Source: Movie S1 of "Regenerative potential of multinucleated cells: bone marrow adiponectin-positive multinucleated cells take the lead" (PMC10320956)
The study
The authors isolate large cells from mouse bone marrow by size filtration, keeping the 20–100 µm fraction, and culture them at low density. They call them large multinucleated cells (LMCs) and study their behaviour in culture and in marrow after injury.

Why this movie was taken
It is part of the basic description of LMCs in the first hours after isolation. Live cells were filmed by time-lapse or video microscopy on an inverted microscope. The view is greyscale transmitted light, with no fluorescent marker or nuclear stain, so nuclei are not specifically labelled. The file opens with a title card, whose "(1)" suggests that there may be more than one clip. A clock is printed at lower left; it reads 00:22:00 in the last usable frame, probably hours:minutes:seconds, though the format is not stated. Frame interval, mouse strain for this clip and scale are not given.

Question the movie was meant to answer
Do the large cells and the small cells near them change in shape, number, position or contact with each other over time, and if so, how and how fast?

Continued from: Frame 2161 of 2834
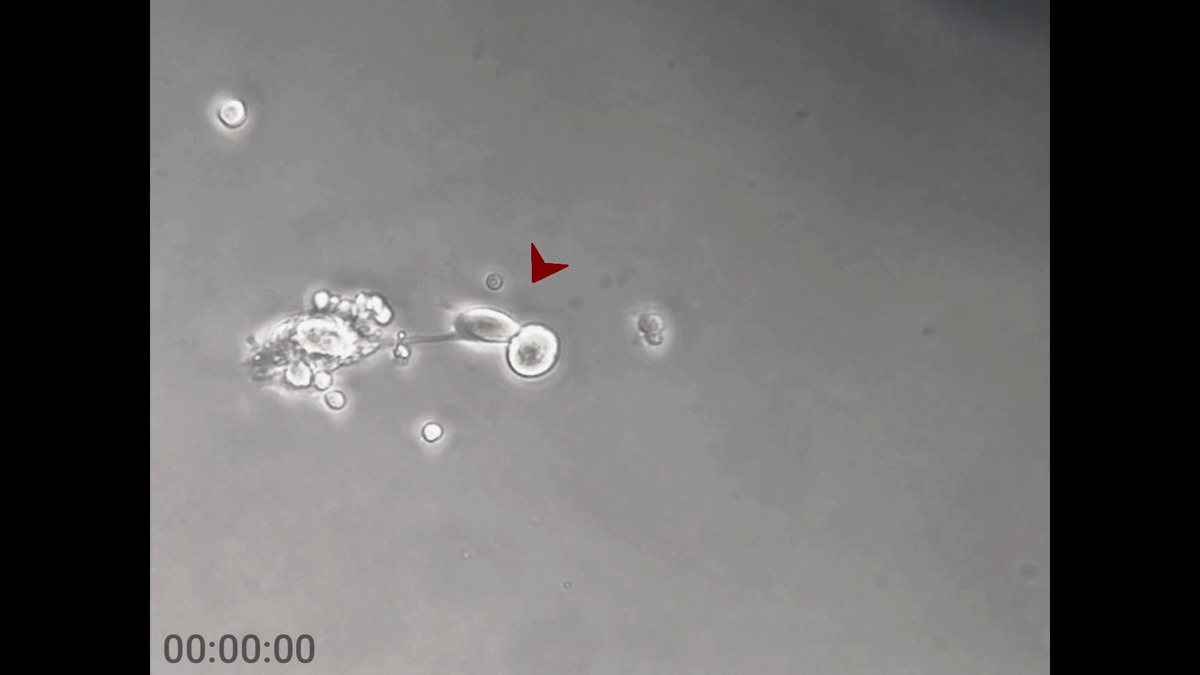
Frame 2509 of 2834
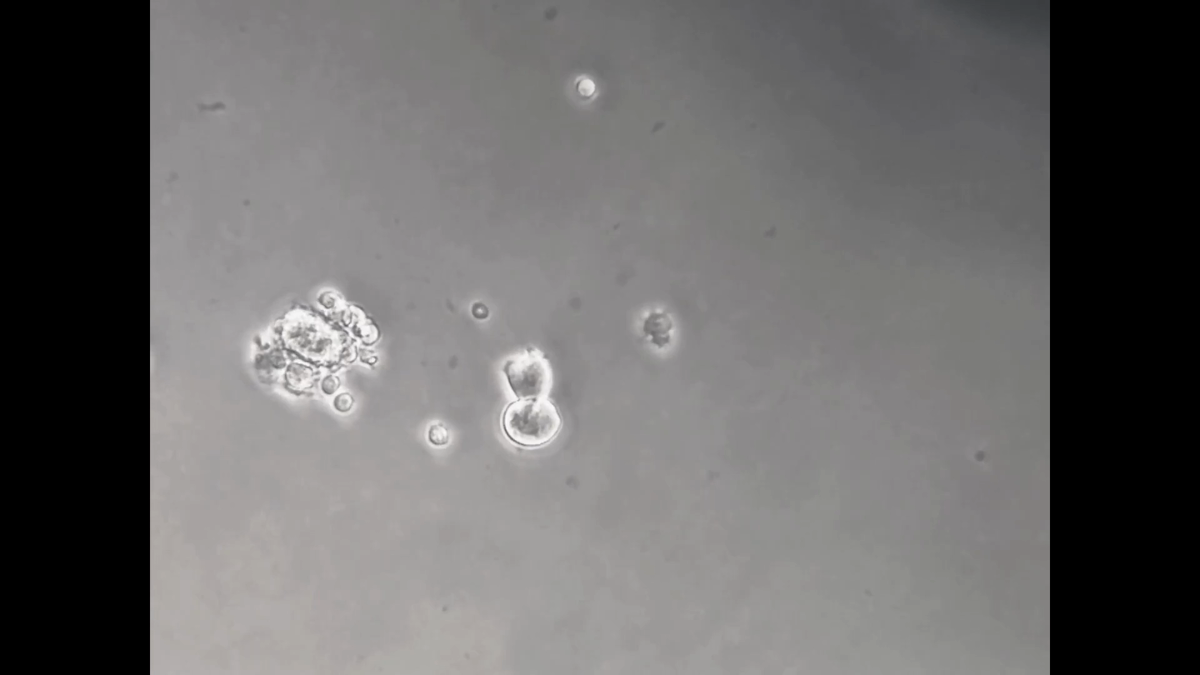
The spindle-shaped large cell loses its tail and draws up into a compact body while staying joined to its partner. It thickens and swings round during the first minutes, developing a fringed edge that may be retraction fibres or ruffles. The straight tail then parts at the cell's end, between the clock's 5- and 10-minute readings, and stays fixed to the mass as a free rod of nearly full length. It was therefore not a taut cord that recoils when cut; it may be stiff or stuck to the dish. Shortly before 10 minutes it folds back abruptly into a short dark rod and is gathered into the mass, whose pointed end and small bodies pull in too. The cell itself shortens only gradually, over the next couple of minutes, so active cortical contraction is more likely than elastic snap-back.

The round cell travels steadily, by more than its own diameter, broadly with the drifting cells, so flow may have helped pull the spindle round and off its tail. Their contact looks broader than at the start, the opposite of a closing neck: the final hourglass resembles division, but two distinct cells made it.

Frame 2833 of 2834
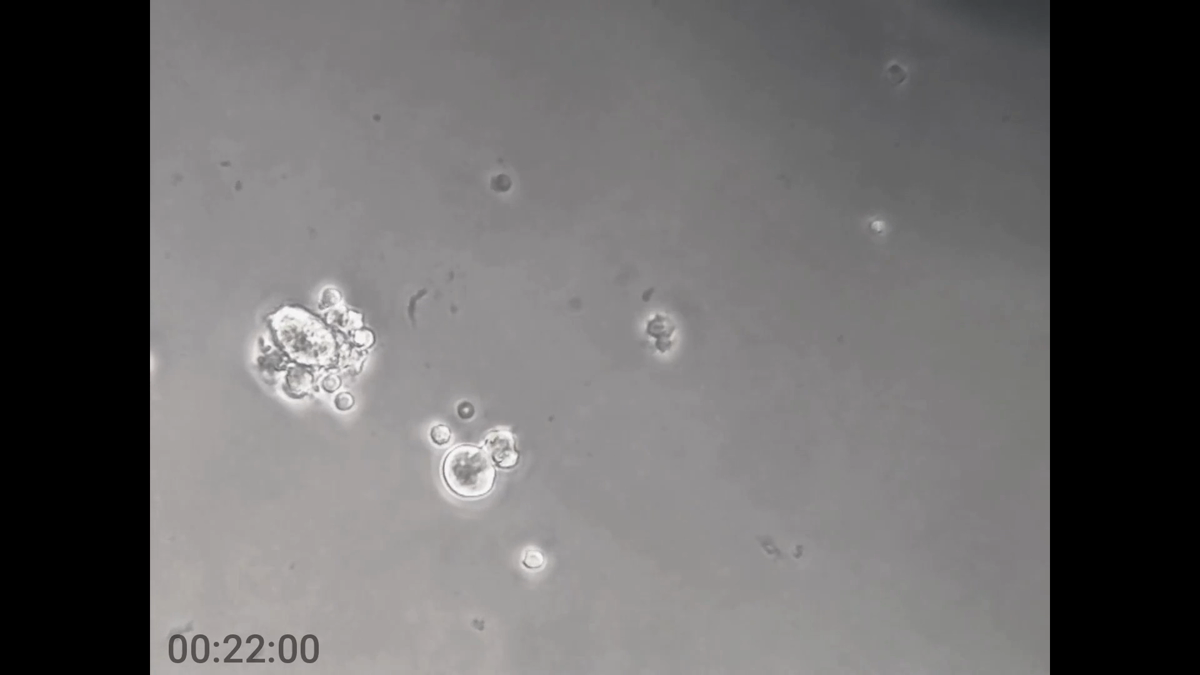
The smaller partner, the former spindle, contracts and becomes lobed while the round cell stays smooth and much the same size. From about 12 minutes it puts up a blunt projection, tallest near the 15-minute reading. By 20 minutes it has drawn in to a compact, knobbly body, its pale stalk to the round cell shortening last. Cortical contraction with blebbing is likely. Volume loss in a dying cell or tilting could also shrink its outline, and nothing here separates these.

The contact that had broadened has since narrowed, but it has not parted by 22 minutes. The final image resembles a bud on a large cell, yet this "bud" was a large, distinct spindle when the clip opened and has become smaller, not grown out. How the two first became joined remains unseen.

The pair turns and drifts toward an attached small cell that holds its place, while a dark small cell, a separate neighbour that has stayed close to the pair, drifts along after them and a bright one passes by. The new grouping comes from transport and adhesion, with no completed budding in either clip.

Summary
Freshly plated mouse marrow behaves here as a weakly adhesive mixture: large granular cells, small cells and a cobbled mass, probably an aggregate, stick, stretch, part and drift. In the first clip, a large round cell already outside the mass creeps away over about 45 minutes, initially against the drift. A second is uncovered within about a minute, soon after 15 minutes, when the mass slips aside; it follows more slowly, joined to the first by a slack strand. The link fails by about 45 minutes without a visible closing neck. The freed cell moves along the mass against the drift, then returns with it. The second cell, drawn into a spindle, contracts to a sphere over about three minutes around 80 minutes, probably by cortical tension. The two touch again a few minutes after 90 minutes, without visible fusion. The second clip, possibly another sample, opens with a spindle already touching a round cell. The spindle parts from its tail, which folds back onto the mass, then rounds and becomes compact and lobed by 20 minutes. The pair is still joined at 22 minutes.

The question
Partly answered. Large and small cells do change shape, position and contacts: creeping and drift take minutes to tens of minutes, rounding takes a few minutes, and the mass's slip and the tail's collapse are faster. Frames 259–751 show separation from the mass, 1141 the broken link, 1837 rounding, 2029 renewed contact, and 2161–2833 the shrinking spindle. Local numbers change by arrival, departure or uncovering; I saw no division or completed budding. The arrowed small cells of the first clip arrive from open medium, and the one at the second cell's tip probably did too, across a short unfilmed gap. The final bud-like pair began as two distinct large cells. Budding or fission begun before filming is not excluded: osteoclasts in culture can split through a thin link over hours and later rejoin (PMC3349023). Without a nuclear stain, scale or exact interval, parentage, multinuclearity and precise speeds remain unresolved.

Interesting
1. A stretched large cell rounds up over minutes in each clip. In the first, shortening starts before the inner contact lets go; in the second, the parted tail stays straight rather than recoiling at once. This favours active contraction over elastic snap-back; I am moderately confident. Laser-cut the attachment with and without blebbistatin, and compare the shortening.

2. Pliable strands link large cells to each other and to the mass, and one persists for tens of minutes. They could be membrane tethers, proplatelet-like processes, fission links, or sticky DNA or matrix; I cannot choose between them. Label membrane, tubulin, CD41 and DNA, and test whether DNase or nocodazole removes them.

3. The mass sheds and rearranges separate cells, so the size-filtered fraction probably includes aggregates that could look like giant cells giving off offspring. Moderately confident: one blebbed giant cell is not excluded. Mix marrow from two differently fluorescent mice before filtration: mixed-label masses would show aggregation. Then film single, sorted large cells with nuclear and membrane dyes; only a nucleated daughter of the same label, separating from an isolated cell, would support budding.

